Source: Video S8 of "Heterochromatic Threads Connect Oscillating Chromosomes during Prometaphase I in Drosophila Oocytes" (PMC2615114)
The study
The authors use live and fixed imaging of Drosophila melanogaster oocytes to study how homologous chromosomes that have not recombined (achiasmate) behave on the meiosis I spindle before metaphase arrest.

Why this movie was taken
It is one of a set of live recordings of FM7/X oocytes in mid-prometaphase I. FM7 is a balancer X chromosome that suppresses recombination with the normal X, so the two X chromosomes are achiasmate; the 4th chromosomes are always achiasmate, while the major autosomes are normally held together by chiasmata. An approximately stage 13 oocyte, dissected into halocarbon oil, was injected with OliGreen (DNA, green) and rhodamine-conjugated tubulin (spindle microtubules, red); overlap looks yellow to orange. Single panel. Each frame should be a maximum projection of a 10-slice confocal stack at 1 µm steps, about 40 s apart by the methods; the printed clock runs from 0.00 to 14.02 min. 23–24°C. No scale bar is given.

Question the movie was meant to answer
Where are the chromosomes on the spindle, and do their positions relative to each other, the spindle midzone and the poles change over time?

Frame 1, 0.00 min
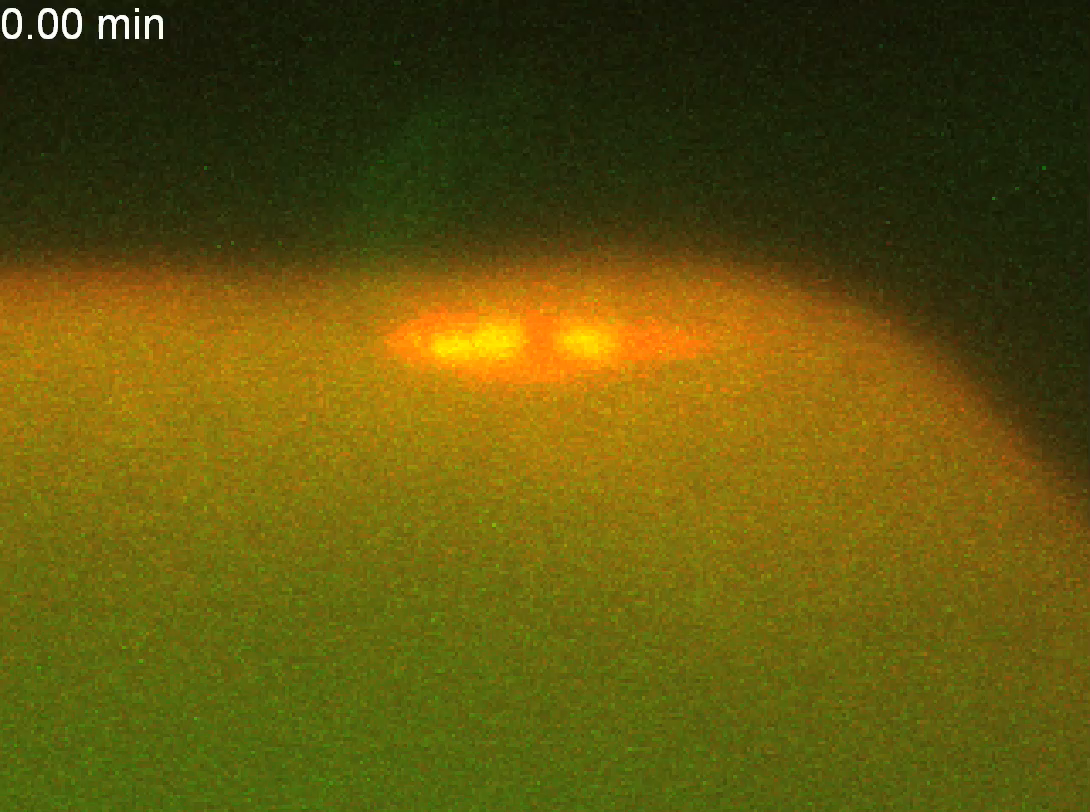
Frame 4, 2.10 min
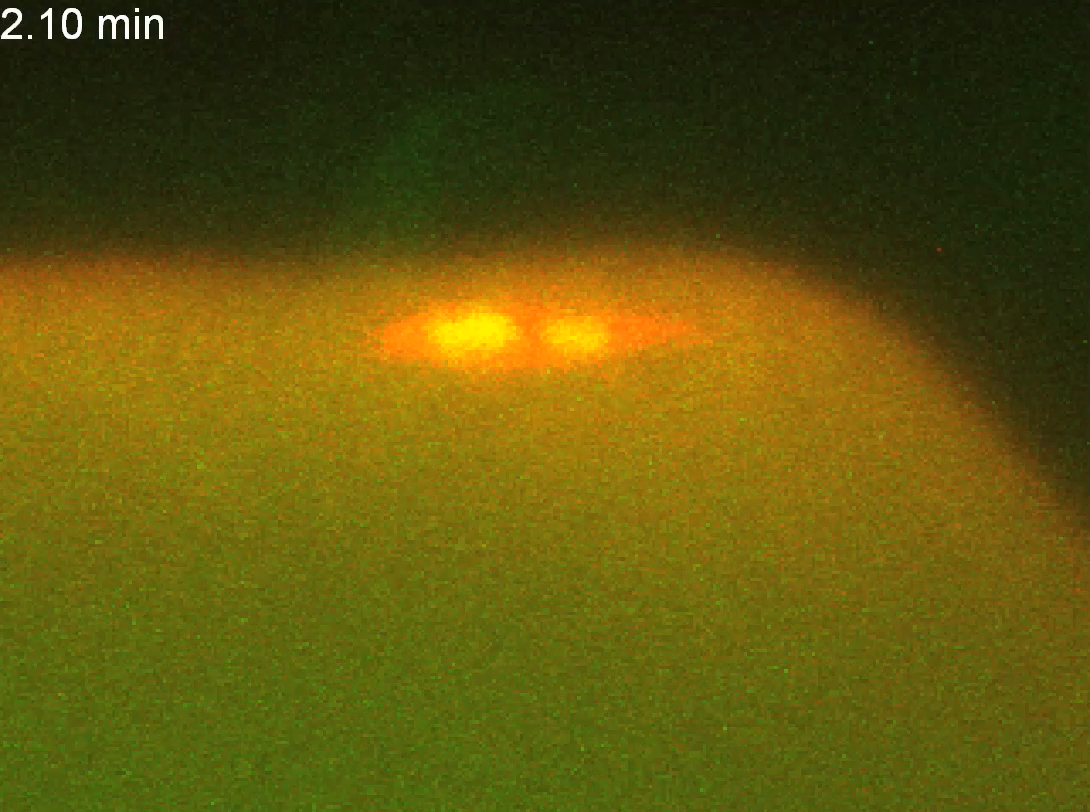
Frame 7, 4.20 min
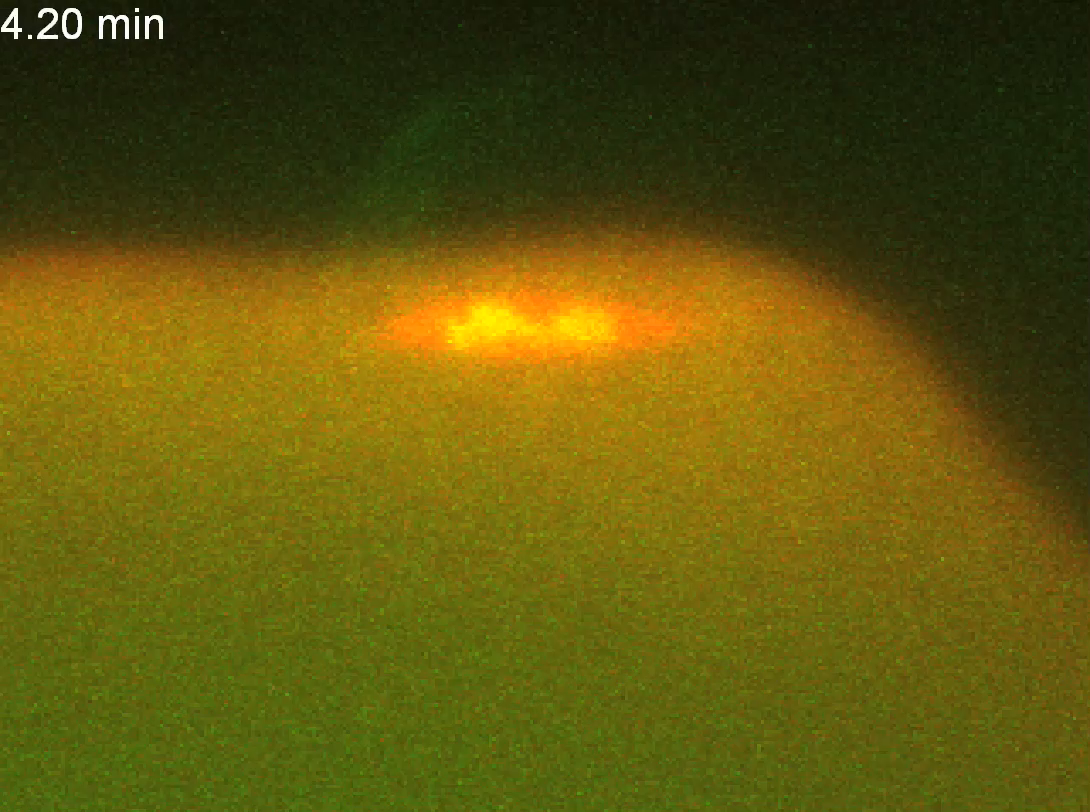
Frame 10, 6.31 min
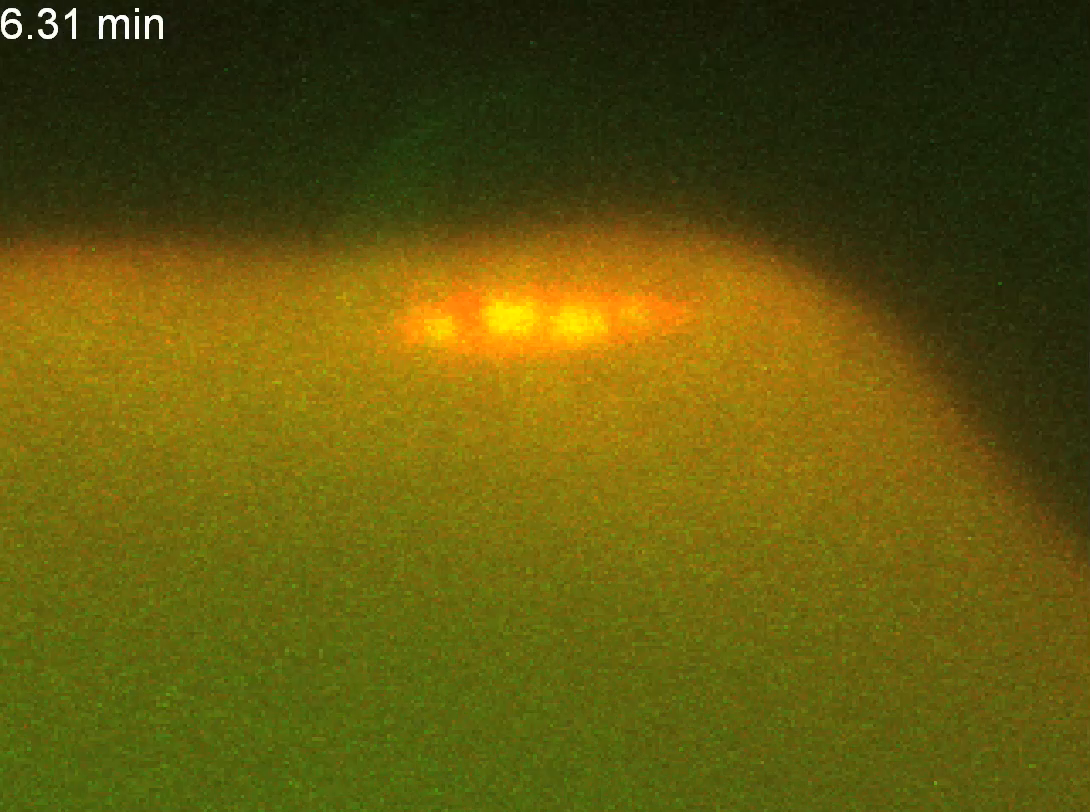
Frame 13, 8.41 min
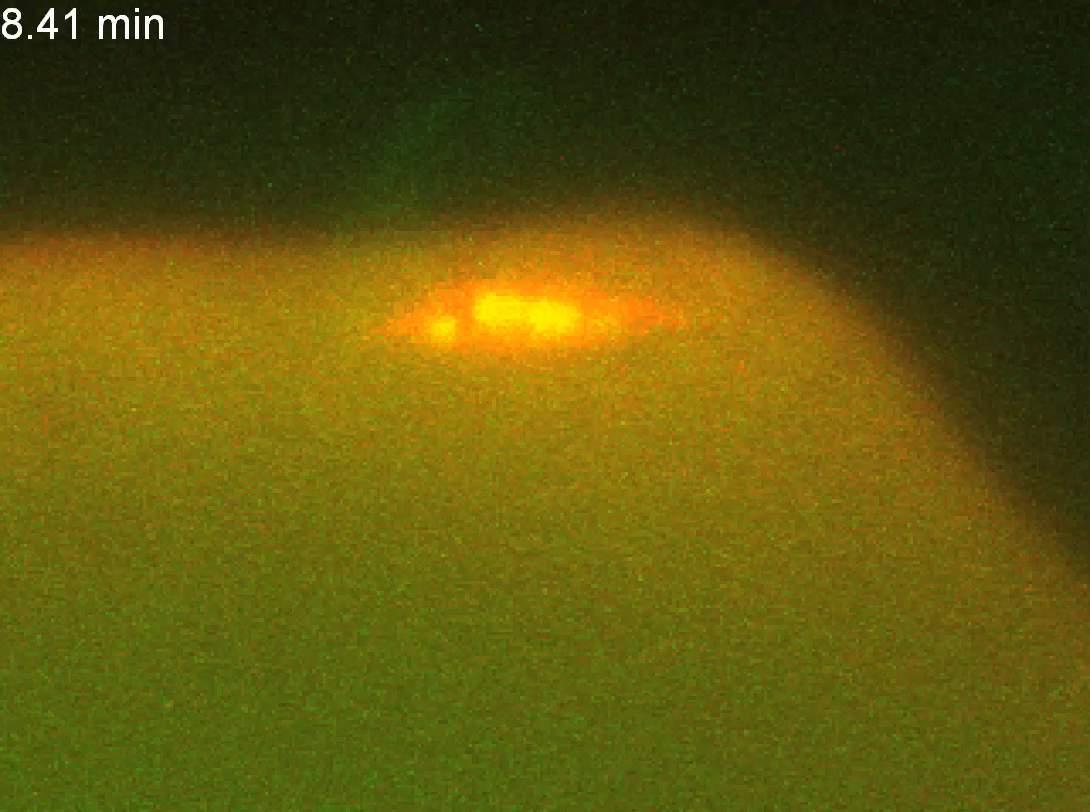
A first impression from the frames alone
A chromosome-sized piece of DNA bridges the midzone and the far side keeps more DNA afterwards. Seen: two OliGreen masses are separated at 3.50 min, a broad arm of DNA fills one side of the gap at 4.20 min, and the gap is clear again at 4.91 min with a brighter, rounder far mass. From my notes, the far side's share of DNA signal rises from about a third to about 44% and does not fall back. Inference: an achiasmate chromosome, more likely an X than a 4th given the amount, left its half-spindle and crossed in about 1.4 min or less. Such a crossing could be how two homologues on the same side come to lie on opposite sides. Depth change is the main alternative.

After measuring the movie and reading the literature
An X chromosome crosses the spindle's middle
In the one fly egg cell filmed here, about one X chromosome's worth of DNA appears to move from one half of the division spindle to the other within about 1.4 minutes, which is what the authors already report for this movie.

The two tests that would settle this, raw image stacks and a live X-specific label, cannot be run here. What follows rests on one event in one oocyte, with two other oocytes as a scale.

The two X chromosomes of an FM7/X oocyte have no crossover to hold them together and can wander on the meiosis I spindle. The first reader saw DNA bridge the gap between two masses at 4.20 min and proposed that an X had changed sides.

The bridge is there. The gap is empty in frames 1-6, filled in frame 7 to about a third to a half of the height of the masses beside it, and empty in frame 8. It lies at the middle of the spindle. The far side's share of DNA steps from 31 +/- 2% to 45 +/- 2%, whichever threshold or background is used. In stretches of two other movies without a crossing, the share of the far body changes by at most 1.3 and 4.3 points between frames, against 11 from frame 6 to frame 8 here.

How much DNA moved? Single Xs read 11-13% in S12 and 11-16% in S7, and two Xs together 23-29%. The step of about 14 points is thus about one X, and far more than a 4th. After the crossing a body of 13-17% remains at the left end, the size expected of the X left behind.

Several measurements weaken this. The far side gains 47-53k units while the near side loses 33-87k, and the near side was already falling beforehand. The far mass also becomes brighter at its peak, as better focus would make it. Shares in S12 drift by up to 5.8 points without any crossing. Frames 13-16 cannot be divided, and the last frame falls to 37-39%. A focus change or a sliding autosome therefore remains possible, though neither explains the bridge and the amount together.

The source paper already reports the event. It cites Videos S8 and S9 for Xs that began together on one side and then dissociated so that one moved across the midzone, and S9 is captioned as an X crossing. Figure 4, Figure S2 and the model in Figure 9 make the general point.

What is left as new is small: a time window of 3.50-4.91 min and a DNA amount that agrees with the authors' identification. The text cites S8 and S9 beside 'two oocytes', but their fine noise shows they are one recording. The finding is real, its interpretation is the authors' own, and the force behind the movement is untested.

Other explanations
1. Change of depth or focus of the far mass: about 8%. For: its peak brightens in frame 8. Against: the bridge in frame 7, a loss on the near side of roughly similar size, and a 10-slice projection. Cannot be excluded without raw stacks.
2. An autosome arm stretches or slips across the midzone: about 6%. For: autosomal slippage is reported in 11/16 such oocytes, and the two central masses slide together in frames 9-17. Against: the gap is clear again at frame 8 with the share already shifted, and the amount matches an X.
3. A 4th chromosome crosses: under 1%; the amount is about ten times too large. A faint right-hand body of 4-6% from frame 10 could be a 4th or part of an X; not settled.

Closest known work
PMC2615114 (opened): nearest; same oocyte, same event, same interpretation. Left as new: only the measured timing and DNA share.
PMC2631148 (opened in passages): commentary on the source; achiasmate homologues on the same side and their movement.
PMC4608789 (opened in passages): in live wild-type oocytes, kinetochores marked by ROD:GFP move from one side of the karyosome to the other; related reorientation, not an identified X crossing.
PMC4207608 and PMC4321026 (not opened, search abstracts only): threads between achiasmate homologues, and segregation of unpaired chromosomes.

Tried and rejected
Four-Gaussian fits to the DNA profile: unstable when masses touch, used only for frames 10-12. Half-spindle shares in frames 13-16: cut undefined. Tubulin as depth control: mostly saturated. S6 partition: one connected object from frame 19. S7 frames 27, 31, 33, 35: the script picked up the printed clock instead of DNA, discarded. First S7 script failed. My first draft called the gain and loss equal; re-measurement shows only rough agreement.

